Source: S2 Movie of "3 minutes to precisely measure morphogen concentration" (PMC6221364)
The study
The authors film transcription live in early syncytial fruit fly embryos to study how hunchback (hb), a target of the Bicoid morphogen, responds to position along the head-to-tail axis. They use MS2-MCP labelling: nascent RNA carrying MS2 loops is bound by maternally supplied MCP-GFP.

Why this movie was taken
To film two transgenes, each an 18 kb piece of the hb locus with a 24-loop MS2 cassette inserted at a different place. The clips appear to run one after the other, labelled in the frame: "5' UTR" (cassette within the hb intron), then "3' UTR" (cassette in the 3' UTR). Green: MCP-GFP, with bright nuclear spots marking nascent MS2 RNA. Red: NUP-RFP, nuclear envelope, used to detect nuclei. Anterior is left; the field spans about -25% to 25% of embryo length around the middle. Confocal stacks were taken continuously at about 25°C. Scale bar 10 µm. A clock is printed; it probably restarts with the second clip, but this is unsure.

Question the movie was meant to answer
Where along the axis, and when, do transcription spots appear in nuclei with each insertion?

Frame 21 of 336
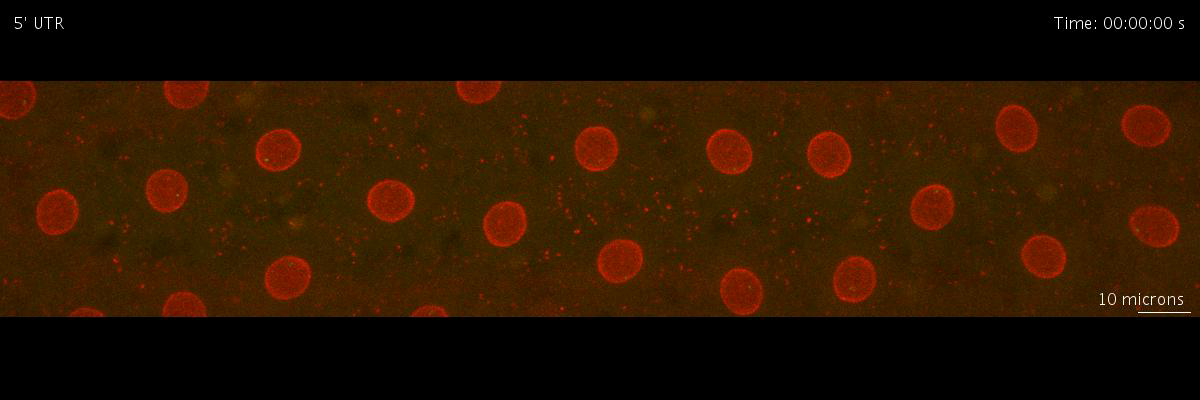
This is a fly embryo in its syncytial stage: nuclei share one cytoplasm and divide rapidly and nearly in synchrony just beneath the surface. Maternal Bicoid protein is most concentrated at the head end, and nuclei read its local level to decide whether to transcribe hunchback. Because mitosis halts transcription, each nucleus must make that decision again in every short interphase. In this first transgene, polymerase copies the MS2 loops in the hb intron, and maternal MCP-GFP binds them, so an active locus should appear as a nuclear spot. The experiment asks where and when such spots arise.

The embryo is now in interphase of an early cycle, since NUP-RFP outlines smooth, closed, round envelopes. The nuclei are about 8–9 µm wide and roughly 20 µm apart, which suggests about cycle 10 or 11, with several divisions still to come before cellularization. NUP-RFP also marks cytoplasmic puncta, probably nucleoporin stores such as annulate lamellae, which are known from other work on these embryos; lying outside nuclei, they are not transcription sites. MCP-GFP is mostly diffuse and largely kept out of the nuclei. A few nuclei, from the anterior to one far-posterior nucleus, contain a faint speck barely above background, so a few hb loci may already be active, but no anterior–posterior pattern of transcription is evident yet.

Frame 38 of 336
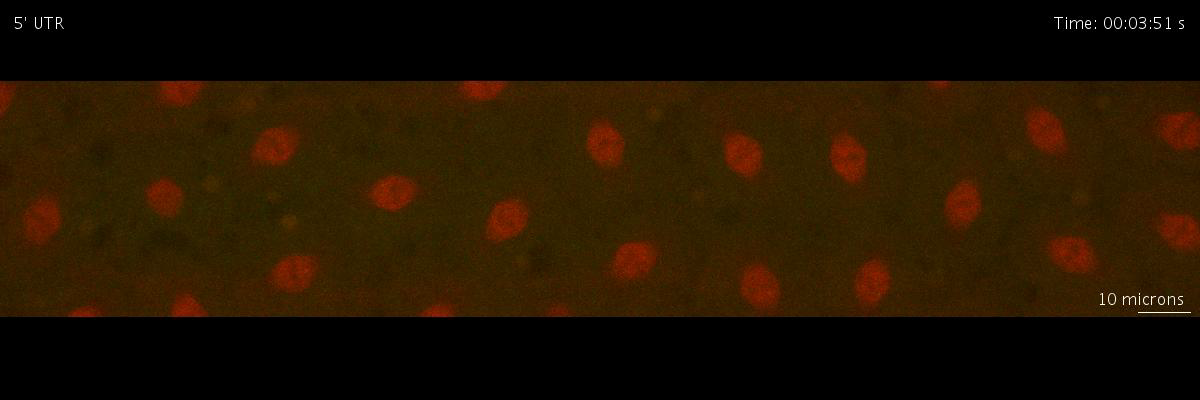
The nuclei run hb at the end of this interphase, then mitosis shuts it off across the field. MCP-GFP spots brighten over the first minute and a half until nearly every anterior and middle nucleus carries one. Only about three of seven posterior nuclei do, and just one of those some way behind the midpoint is bright, so more loci fire where Bicoid is higher.

Mitotic entry overlaps with this activity. NUP-RFP leaves the nuclear rim at about 1:08–1:22, nearly together along the axis, and fills the nuclear region, consistent with nuclear pores disassembling; MCP-GFP then enters the same space. Cytoplasmic NUP-RFP puncta have dispersed by 2:30, probably through the same mitotic kinase activity. Some spots outlast the rim to 2:30, then are nearly gone by 3:11, probably as condensing chromosomes shed polymerase and nascent RNA. By 3:51 NUP-RFP fills tapered, spindle-shaped regions, suggesting metaphase; in other work, fly nucleoporins gather around the spindle. Chromosome separation is not yet visible.

Meanwhile posterior nuclei drift about 4–5 µm posteriorly and anterior ones hardly move, like the collective movement after metaphase onset known from other fly embryos [PMC3813724].

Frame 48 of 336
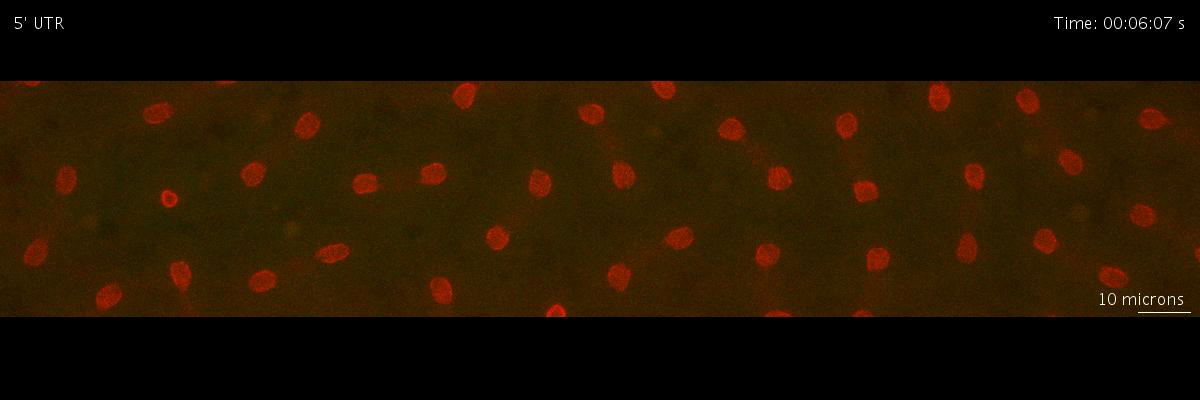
The nuclei complete mitosis in near synchrony and rebuild their envelopes, so the hb loci start the next cycle from a silent state. The spindle-shaped NUP-RFP regions barely change until about 4:32, supporting the metaphase reading. They then stretch from about 9 to 18 µm by 5:27, as expected of anaphase spindles driving sister chromosomes apart, although the chromosomes themselves are unlabelled.

NUP-RFP concentrates at both ends by 5:40, and by 6:07 it outlines separate daughter nuclei about 4–5 µm wide, with faint trails still linking some sisters. Nucleoporins are probably reassembling on the decondensing chromosomes, which restores import of factors such as Bicoid. No nuclear MCP-GFP spots have returned, so renewed hb transcription is not yet detectable.

One anterior nucleus stays compact and becomes a single small ring; its spindle probably pointed into the embryo, hiding the sister below, though a failed division is possible.

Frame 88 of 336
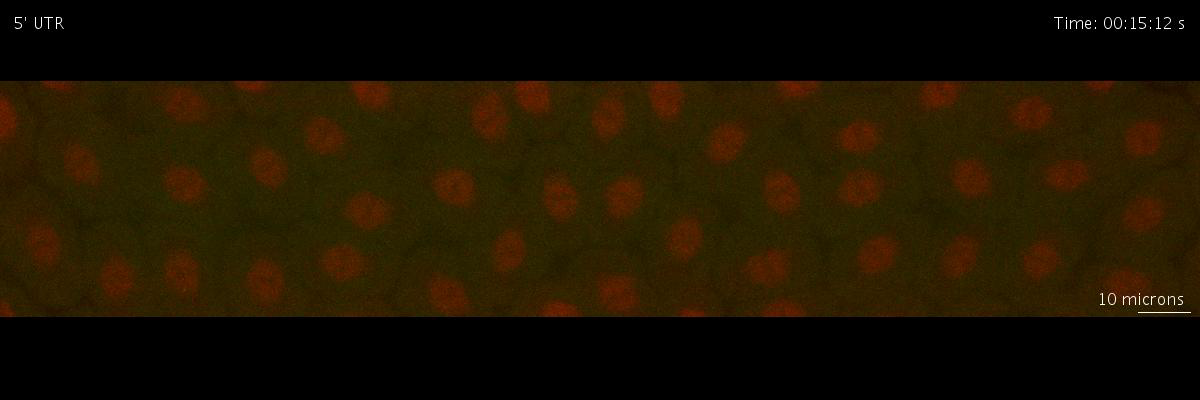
The nuclei run through another full cycle, probably cycle 11 by their density, and hb is visibly active only in its last few minutes, at that point along the whole field. Closed envelopes grow from about 5 to 9 µm as nuclear import resumes, yet no clear MCP-GFP spots show at 7:43 or 9:04. The first appear at about 9:45, four minutes after the sisters separated, and by 11:47 about three quarters of nuclei carry one. Because the loops lie early in the gene, this lag probably reflects Bicoid re-entry and slow initiation more than elongation.

Some nuclei stay dark beside active neighbours, so activation looks stochastic. The active share hardly falls toward the posterior, where most nuclei also fire, but their spots are dimmer, roughly half to two thirds as bright. Bicoid is scarce there, so other activators or the cassette's own sequence probably help switch loci on, while Bicoid sets how strongly they fire.

Rims break down from about 12:35 anteriorly to 12:50 posteriorly, a mitotic wave. Most spots outlast this; posterior ones vanish first, by 13:37, and the rest by about 14:30. By 15:12 NUP-RFP regions narrow around probable spindles. The compact anterior nucleus grew to normal size, which favours a tilted spindle over failed division.

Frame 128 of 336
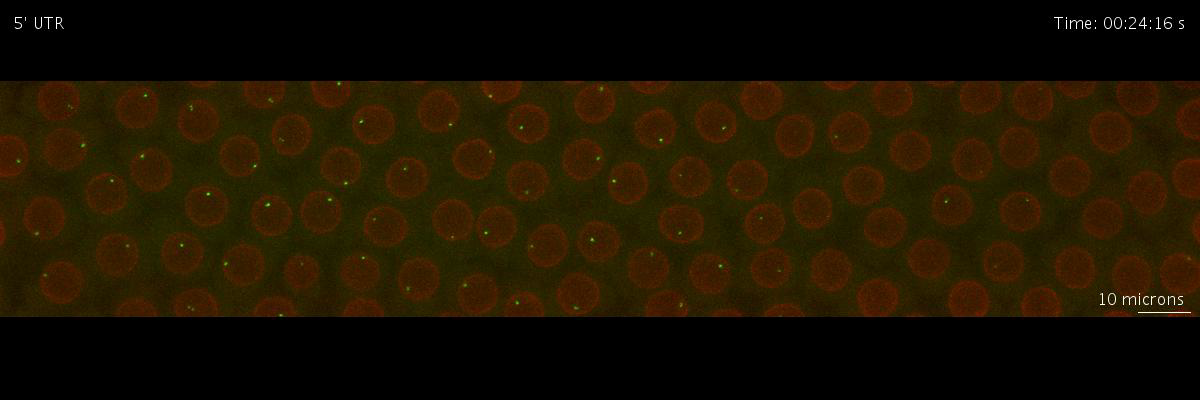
The nuclei now resolve Bicoid-dependent hb activation into an anterior domain. They first complete another mitosis: NUP-RFP regions lengthen along the spindles by 16:47, sisters separate at about 17:07, and by 18:09 closed envelopes surround daughters of about 5 µm. These swell to roughly 8 µm and sit more densely, probably in cycle 12.

No clear MCP-GFP spots appear at 19:44. A few loci start by 21:19, many by 22:41, and by 24:16 nearly all anterior and middle nuclei carry a spot, including many that lagged behind active neighbours. First spots again come about four minutes after sisters separate, the same lag as last cycle, so the restart time looks fixed while the responding share of anterior nuclei rises.

Posterior loci also fire, but briefly: spots show in about 10–12 of 29 posterior nuclei from 22:13 to 23:35, weaker than the anterior ones, and fewer remain by 24:16. The limit of firing therefore moves anteriorly while the interphase runs. In the last cycle most posterior nuclei stayed active until mitosis, so the embryo seems to be gaining a way to silence loci that Bicoid supports poorly, perhaps loss of a uniform activator or arrival of repressors. Paired specks in a few nuclei may be replicated sister loci.

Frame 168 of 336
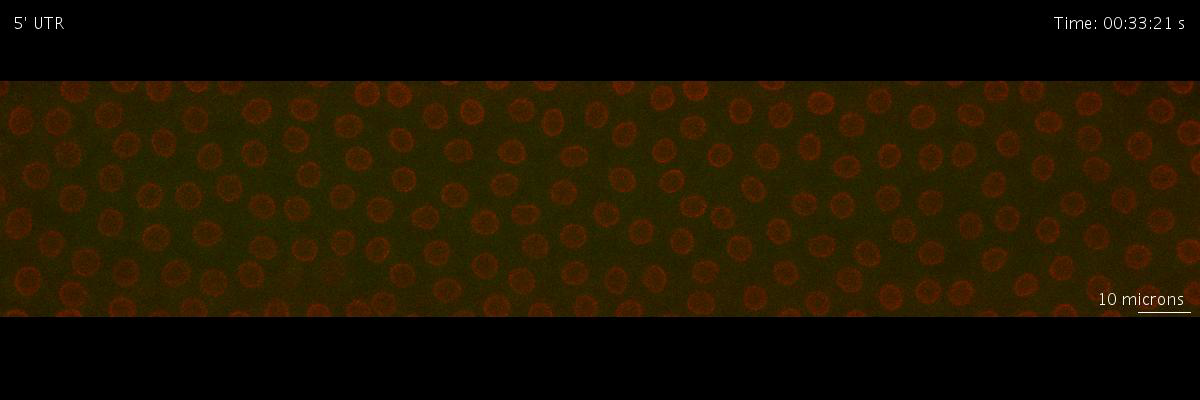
The nuclei finish sharpening the hb domain, hold it until mitosis erases it, then rebuild as a denser population that must read Bicoid again. The last posterior spots go out by 25:24 although those envelopes are intact, leaving a limit about 6% of embryo length behind the middle. At 25:52 MCP-GFP spots remain in nearly all anterior and middle nuclei, and individual loci still fluctuate. Loci with little Bicoid probably sustain initiation poorly.

NUP-RFP leaves the rims in a wave, at about 26:40 anteriorly and 27:10 posteriorly, as pores disassemble, yet many loci keep nascent RNA past this. Spots then vanish in the same order, anterior ones by 27:40–28:07 and nearly all by 28:48, probably because chromosome condensation stops initiation and strips remaining polymerase and transcripts. Anterior sisters also separate about 20 seconds before posterior ones.

NUP-RFP gathers into compact daughter masses by 31:45, and closed rings about 5 µm wide are present by 33:21, at nearly twice the density, probably starting cycle 13. Envelope breakdown came about 14 minutes after the previous one, against about 11.5 before, consistent with slowing cycles. No locus is visibly active yet, so the pattern is not carried through mitosis as ongoing transcription.

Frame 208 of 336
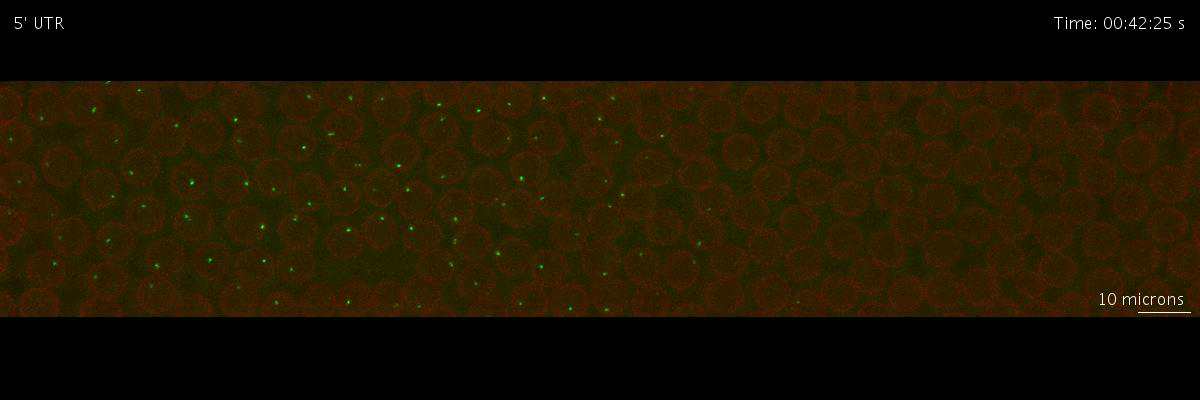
The nuclei read Bicoid again in what is probably cycle 13, and this time they set up a clearer anterior hb domain within minutes. Their envelopes grow from about 5 to 7–8 µm, as expected with nuclear import, and no locus is clearly active at 34:56. The first anterior loci fire at about 35:23, again four minutes after sisters separate, middle ones follow within about a minute, and nearly every anterior nucleus has a spot by 37:12. The spread toward the posterior is probably partly the mitotic wave, since anterior nuclei were born about 20 seconds earlier, and partly slower activation at lower Bicoid.

About fifteen scattered posterior loci, perhaps a quarter of those nuclei, also fire by 37:12–37:39, but only four are left at 38:33 and none at 39:28. The limit then lies about 6% of embryo length behind the middle, where it also ended in cycle 12. The border therefore sharpens again by shutting off early, poorly supported firing, now about a minute sooner, perhaps through low Bicoid or incoming repressors.

Anterior loci persist but fluctuate, suggesting bursty initiation. Usually one spot per nucleus fits a single transgene copy; the few late doublets are probably replicated sister chromatids.

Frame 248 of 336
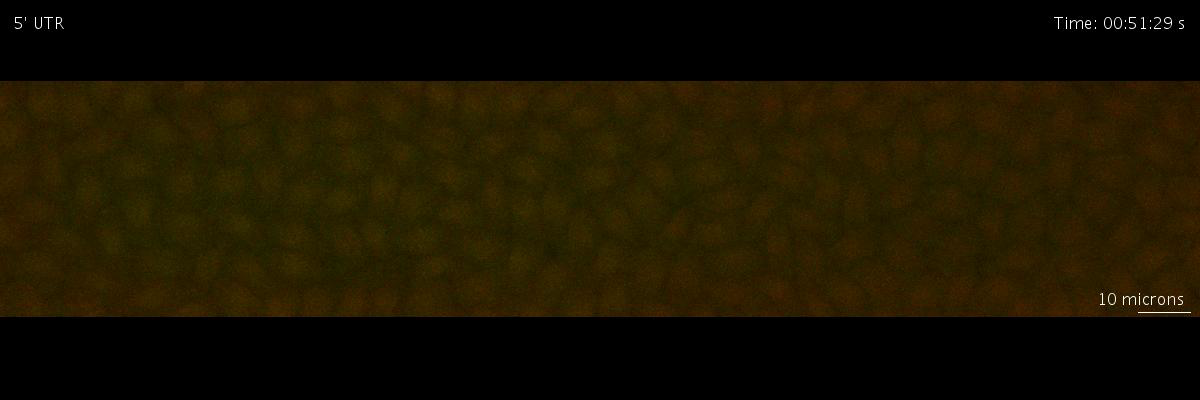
The nuclei hold the hb border steady for most of this interphase, then mitosis silences every locus again. From 42:25 to 46:16, MCP-GFP spots persist in most anterior and middle nuclei, while the limit stays 5–6% of embryo length behind the middle and posterior nuclei remain almost silent. Individual spots still vary in brightness, so the domain seems to be a stable average over fluctuating loci. Unlike in the last cycle it has no posterior loci left to lose, and only a few of the rearmost active nuclei go dark just before division.

NUP-RFP rims break up at about 47:30–48:00, while most loci still carry nascent RNA. By 48:33 only scattered, weak spots remain, lost first at the anterior end and at the border, and none are visible by 49:13, probably because condensing chromosomes have shed their last polymerases and transcripts. By 51:29 NUP-RFP fills blurred, tapered regions, suggesting spindles near metaphase; daughter nuclei are not yet visible.

Envelope breakdown comes about 21 minutes after the previous one, against 14 before. This lengthening strongly supports cycle 13, and the longer interphase gave hb roughly 13 minutes of visible transcription.

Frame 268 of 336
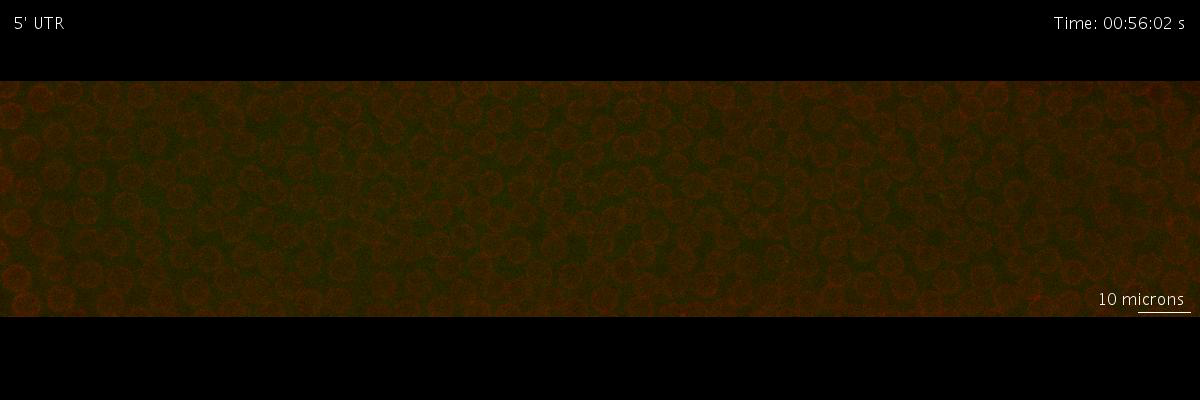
The nuclei complete their thirteenth division and begin what is probably cycle 14, the long interphase in which fly embryos cellularize, with hb still silent. NUP-RFP regions elongate by 52:10, consistent with anaphase, and daughters appear as compact masses by 53:05. Closed rings about 3.5–4 µm wide are clear by 53:46, so separation and envelope rebuilding take less than two minutes. The rings then swell to about 5.5–6 µm by 56:02, as expected when re-formed pores restore import, probably including Bicoid.

The population is roughly twice as dense as before, supporting the cycle count. At 53:05 the rims look slightly more complete toward both ends of the field, perhaps a mitotic wave, though embryo curvature could mimic this.

No MCP-GFP spot is clear anywhere, even anteriorly. Last cycle, firing became visible about three minutes after envelope closure, so this silence probably reflects a normal restart lag rather than loss of hb competence.

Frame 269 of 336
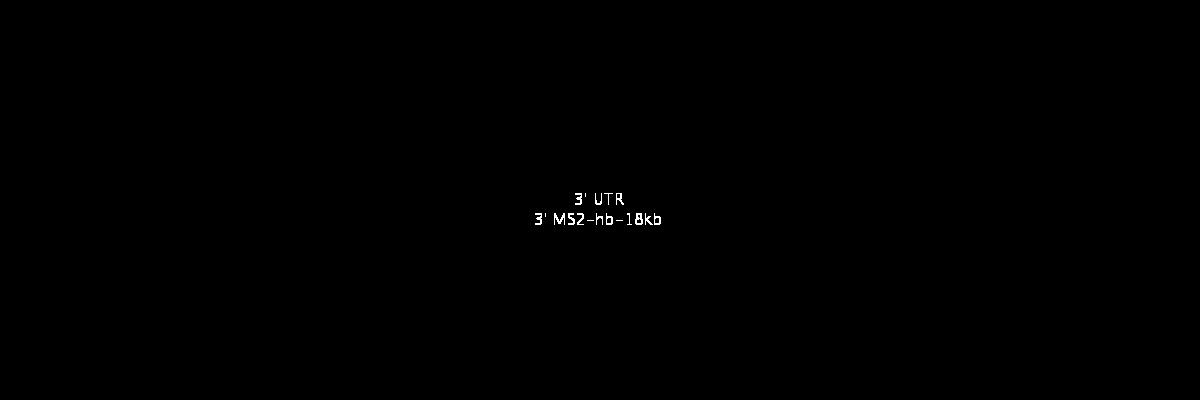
No embryo is in view here: the first recording ends and a title card introduces the second transgene, 3' MS2-hb-18kb. The first embryo's nuclei were last seen early in probable cycle 14 with no hb locus visibly firing, so this clip cannot show whether, or where, hb restarts in that cycle.

In the second transgene, polymerase must copy most of hb before it reaches the MS2 loops in the 3' UTR. Each nascent RNA should therefore bind MCP-GFP only near the end of its synthesis, so spots would be expected slightly later, probably by a minute or two, and dimmer for the same initiation rate. Moving the cassette away from the promoter region also tests whether its sequence influenced firing. If posterior and early-cycle spots become rarer beyond what lower sensitivity explains, the intronic cassette probably helped activate hb where Bicoid is scarce. If they persist, they more likely belong to hb regulation itself.

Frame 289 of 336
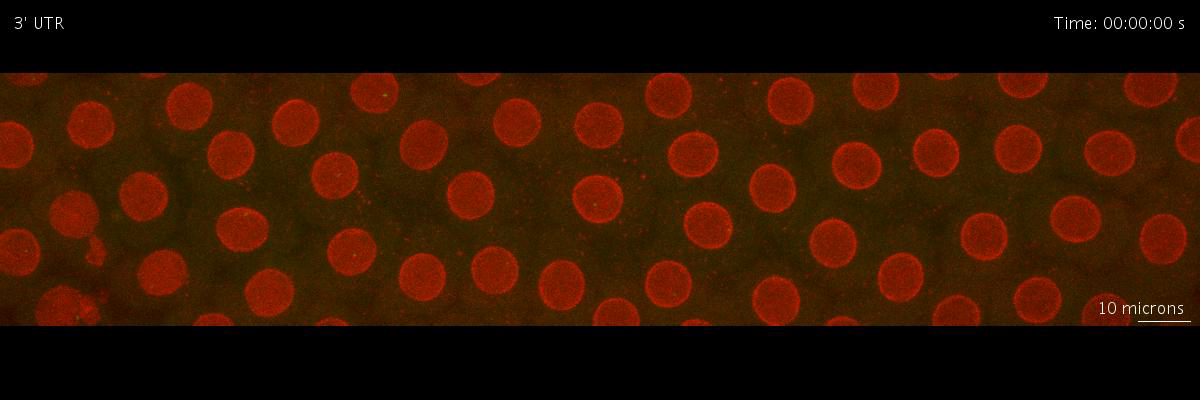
The second embryo is also syncytial, and its nuclei appear to be late in an early interphase, probably cycle 11, with at most weak hb activity. NUP-RFP outlines mostly closed envelopes about 9 µm wide and roughly 15–16 µm apart, a size the first embryo's nuclei reached shortly before dividing. A few of the most anterior nuclei have grainy, poorly defined rims, perhaps because pores are starting to disassemble there, although a tilted surface could also blur them. Irregular NUP-RFP masses between these nuclei could be membrane stores or damaged nuclei.

A few anterior and middle nuclei carry faint MCP-GFP specks, and no clear spots appear posteriorly. If these specks are real loci, some polymerases have already crossed most of hb to the 3' loops. Their dimness fits the late cassette position, but low initiation or different MCP-GFP levels could also explain it. The clock has restarted at zero, so time since the previous mitosis is unknown and onset cannot yet be compared.

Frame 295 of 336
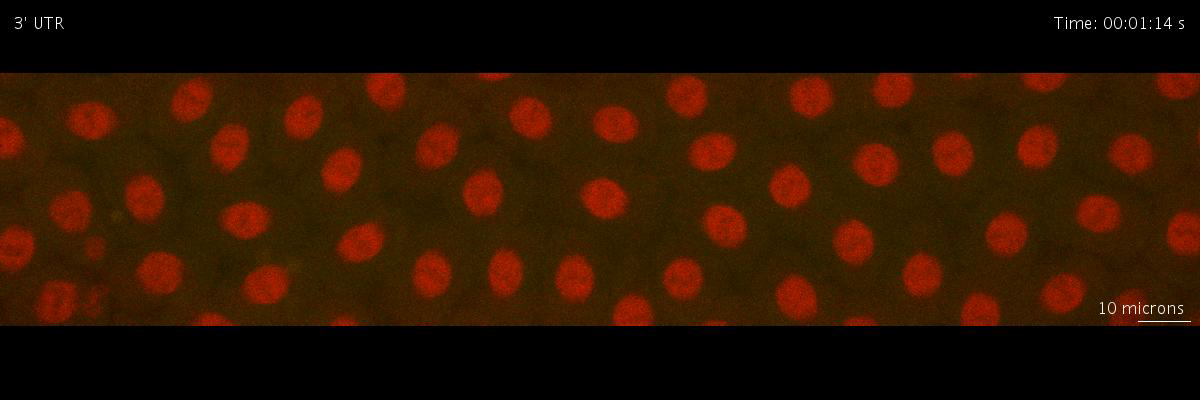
The nuclei enter mitosis together, so the second embryo was indeed caught at the very end of an interphase, and its hb loci now fall silent. Their NUP-RFP rims fade first anteriorly by 0:12, then across the middle, and last at the posterior by about 0:37. This order favours pore disassembly over surface tilt as the cause of the grainy anterior rims, and probably reflects a Cdk1 wave travelling through the shared cytoplasm. Cytoplasmic NUP-RFP puncta disperse over the same period. From about 0:37 middle and posterior nuclei also move 3–4 µm posteriorly while anterior ones stay nearly still, so the sheet stretches; collective movement after mitotic entry is known from other fly embryos [PMC3813724].

A few loci keep weak MCP-GFP spots after rim loss. One, in a nucleus just behind the middle, lasts until 0:50 and is gone by 1:02, so at least some of the earlier specks were real transcription that had reached the 3' loops. Condensing chromosomes probably then shed the remaining RNA.

From 0:50 many nuclear regions show a darker central band, perhaps aligning chromosomes excluding NUP-RFP, and by 1:14 many are oval, suggesting spindles approaching metaphase. No sisters have separated.

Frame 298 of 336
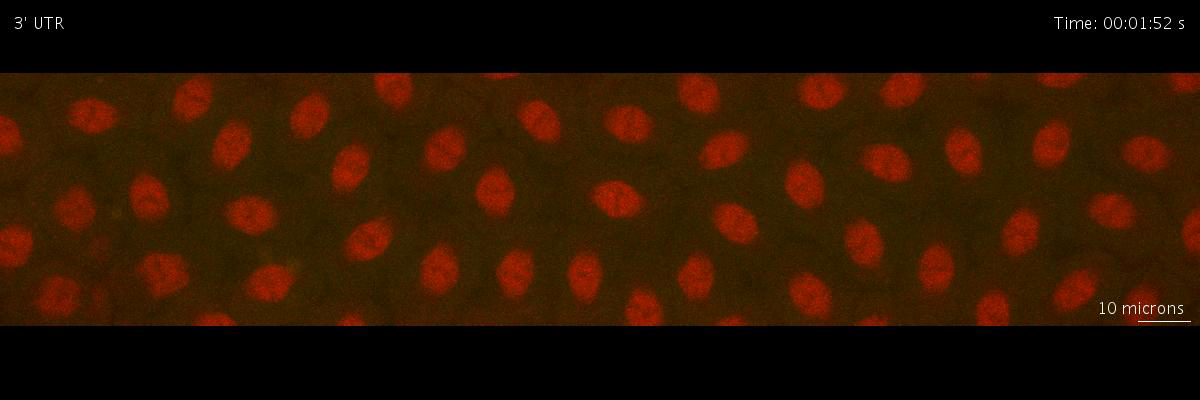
The nuclei are probably moving into metaphase, their spindles turning bipolar while hb stays silent. In posterior nuclei the NUP-RFP region narrows from about 8 to 7 µm and lengthens slightly to about 9 µm, and most nuclei across the field become lemon-shaped. A faint dark band crosses the long axis in several, which supports the earlier suggestion that chromosomes aligning at the spindle equator exclude NUP-RFP. No sister masses have separated, and no MCP-GFP spot is clear in any nucleus.

One anterior nucleus instead becomes angular with several corners from 1:27 onward. It may be building a multipolar spindle, perhaps after an earlier division error, though a tilted spindle could look similar; whether it splits abnormally will help decide.

Middle and posterior nuclei shift about 2–3 µm posteriorly while the most anterior ones barely move, so cytoplasmic flow probably carries them, since simple stage drift would move all equally.

